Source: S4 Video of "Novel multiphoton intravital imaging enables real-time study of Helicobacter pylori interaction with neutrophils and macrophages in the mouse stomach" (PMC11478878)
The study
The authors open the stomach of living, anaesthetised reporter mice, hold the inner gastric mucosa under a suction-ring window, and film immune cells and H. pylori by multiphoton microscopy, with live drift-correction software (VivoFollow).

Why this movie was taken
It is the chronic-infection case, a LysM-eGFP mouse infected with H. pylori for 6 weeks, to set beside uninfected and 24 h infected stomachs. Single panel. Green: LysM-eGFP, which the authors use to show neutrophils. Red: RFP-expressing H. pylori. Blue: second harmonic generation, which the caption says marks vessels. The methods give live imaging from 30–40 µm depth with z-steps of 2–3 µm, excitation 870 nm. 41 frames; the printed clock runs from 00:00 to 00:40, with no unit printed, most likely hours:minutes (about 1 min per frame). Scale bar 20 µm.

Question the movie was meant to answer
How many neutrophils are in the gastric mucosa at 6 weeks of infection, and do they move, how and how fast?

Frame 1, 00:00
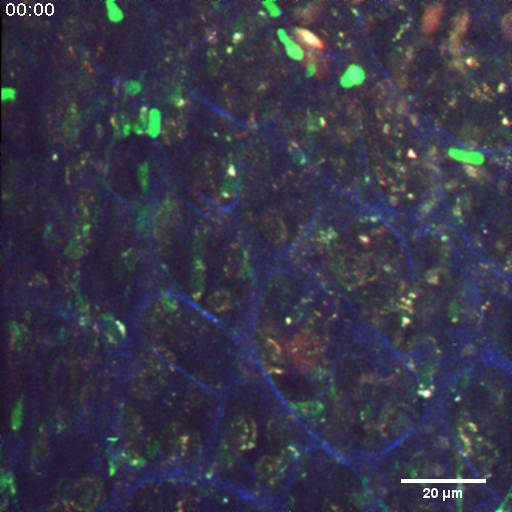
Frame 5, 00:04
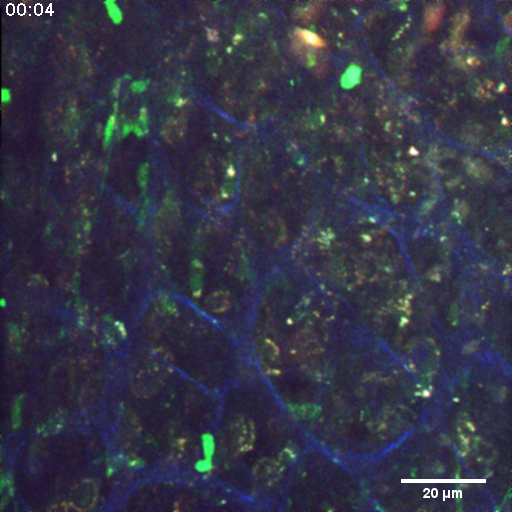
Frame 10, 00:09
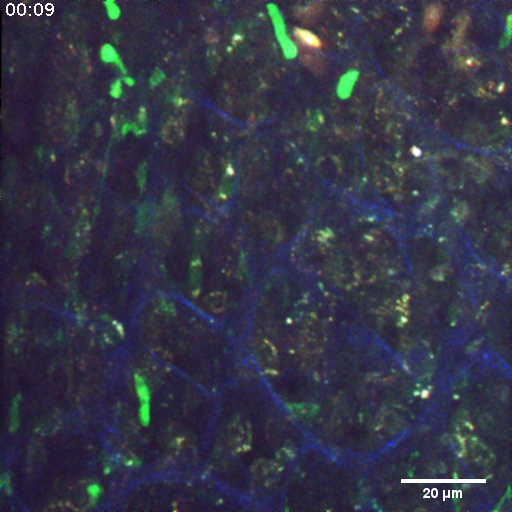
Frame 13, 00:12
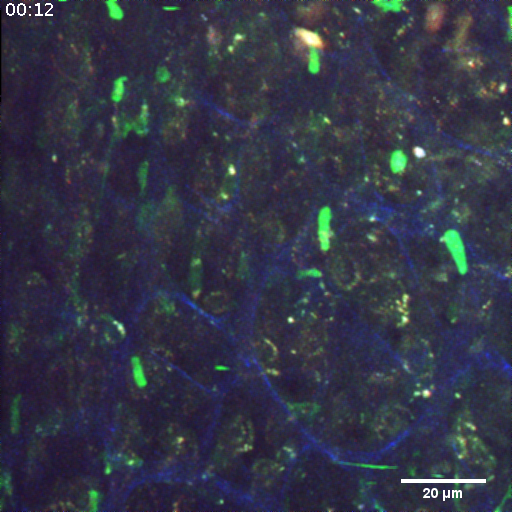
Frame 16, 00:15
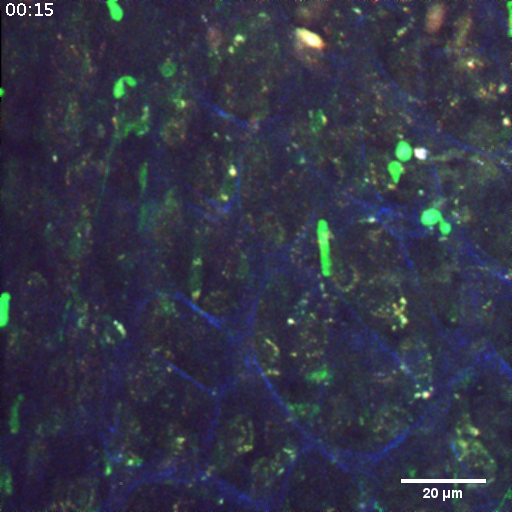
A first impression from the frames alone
Fixed slots impose the same shape, orientation and sometimes dwell on successive neutrophils. Seen: at one far-right site a LysM-eGFP cell with a broad upper end and tapered lower end is held in frames 6-7. A similarly oriented wedge occupies almost the same place in frames 13-14, again for two frames. An oblique rod recurs near the upper autofluorescent body in frames 1, 10 and 18, and a vertical rod recurs just below it in frames 12-14 and 39-41. The earlier notes reported reuse of positions, not of shape. Established: neutrophils are wider than many capillaries and deform to fit them. Inference: the cells act as casts of individual capillary segments, so much of the rod, wedge and hairpin variety may come from vessel geometry rather than polarity or activation. Morphology in this movie would then be a poor readout of neutrophil activation.

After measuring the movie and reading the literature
Neutrophils often align alike at reused sites
In one film of a living infected mouse stomach, different neutrophils that stopped minutes apart at the same spot pointed the same way in 14 of 21 pairs, but their widths, lengths and stopping times were no more alike than those of neutrophils elsewhere.

Two parts of the first reader's claim fail. In 21 pairs of neutrophils visiting the same site minutes apart, width, length, area, rotation-free outline and stopping time are no more alike than between sites. The measures are sound, because one cell in consecutive frames is recognised easily (22 pairs, overlap 0.80 against 0.60 for same-site pairs). One-minute sampling hardly resolves stopping time. A lumen was not tested and cannot be in these films.

What holds is direction. In this movie 14 of 21 same-site pairs lie within 25 degrees, and 7 of 9 reused sites average below that. The mean difference is 21 degrees, against 39 by chance (p=0.002). It survives non-overlapping pairs, removal of any one site, shuffling among neighbours only, and, more weakly, removal of all named sites (9 pairs, p=0.025). Similarity fades within about 20 um. Two sites do not align.

The named examples are real to different degrees. The far-right wedge (frames 6-7 and 13-14) and the oblique club (1, 10 and 18) recur with empty intervals. In the vertical case only the axis matches, since the early rod is half as long.

Other films give mixed answers. Uninfected tissue repeats it in 5 of 7 pairs. The separate field in S1 depends on one site. The 24 h film shows it in 0 of 4 pairs, mostly slow cells. The rest of S1 is this movie again. I therefore claim the effect for this field, with weak support from one other.

The likeliest account is that cells follow the same narrow vessels, which set their axis. Thin rods, raster streaks and the authors' plotted speeds up to about 4 um/s favour flow in a lumen. Against this, cells are not on excess second harmonic signal, which the caption calls vessels, and show modest alignment to its fibres. Tracks outside vessels remain possible.

The source paper measures speed and number, not shape or site reuse. The principle is known: neutrophils in skin capillaries take the capillary's shape, and lung neutrophils elongate in narrow segments. Only the same-site axis count in stomach is left as new. The wider claim that shape reads activation poorly is unsupported: primed lung neutrophils become stiff and round, and here site does not fix width or length. Vessel labelling with faster stacks would settle the cause.

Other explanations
1. Guidance outside vessels, along collagen or gaps between glands. For: modest fibre alignment (p=0.02). Against: raster streaks, short visits, plotted speeds. About 20%.
2. Same cell leaving and re-entering the focal plane. For: limited z-range; the oblique slot is filled one frame at a time. Against: fixed bodies stay in focus while the slot is empty, and lengths differ (40, 66, 38 px). About 5% as the whole cause; not excluded for a single pair.
3. Regional or whole-field bias. 59% of visits lie within 30 deg of vertical, and pairs at 30-60 px are already somewhat alike (32 deg). But global and neighbour-only shuffles both give about 40 deg, not 21. Rejected as the whole cause.
4. Chosen coincidence. The named sites were picked; without them orientation remains at p=0.025 on 9 pairs. For wedge outline, broad-end side and two-frame dwell, coincidence is adequate.
5. Cell polarity along flow could repeat a broad end as a cast would; 9 of 14 does not require either.

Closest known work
Nearest: PMC4192594 (opened at matching passages), skin with S. aureus beads: neutrophils elongated like sausages, physically deformed to the shape of CD31-labelled capillaries, crawling to and fro. Same: vessel geometry sets the rod shape. Differs: skin, bacterial bead, lumen proven there; the passages read make no comparison of successive cells at one site. Left as new: only the count that different cells share an axis at a reused gastric site (14 of 21 pairs), without matching width or length.
PMC13419584 (opened at matching passages), lung preprint: neutrophils stop, elongate and resume in narrow segments, with calcium changes. Differs: follows single cells.
PMC12077900 (opened at matching passages), lung after kidney injury: resting neutrophils elongated, primed ones stiff and rounded; speaks against shape being a poor activation readout.
PMC6456621, PMC8437435 (abstract openings only): transmigration hotspots; reuse of places, not orientation.

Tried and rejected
Same shape at a site: not above chance, although the measure recognises one cell in consecutive frames. Same dwell: not above chance, under-sampled. Same broad end: 9 of 14. Cells on bright second harmonic fibres: no excess. S1 part 2 as replicate: duplicate of S4. S1 part 1 as firm replicate: depends on one site. S3 as replicate: 0 of 4 pairs. The overlap signal in a check (0.49 vs 0.42, p=0.015) disappears once rotation is removed. Not runnable here: lumen labelling, integrin blockade.

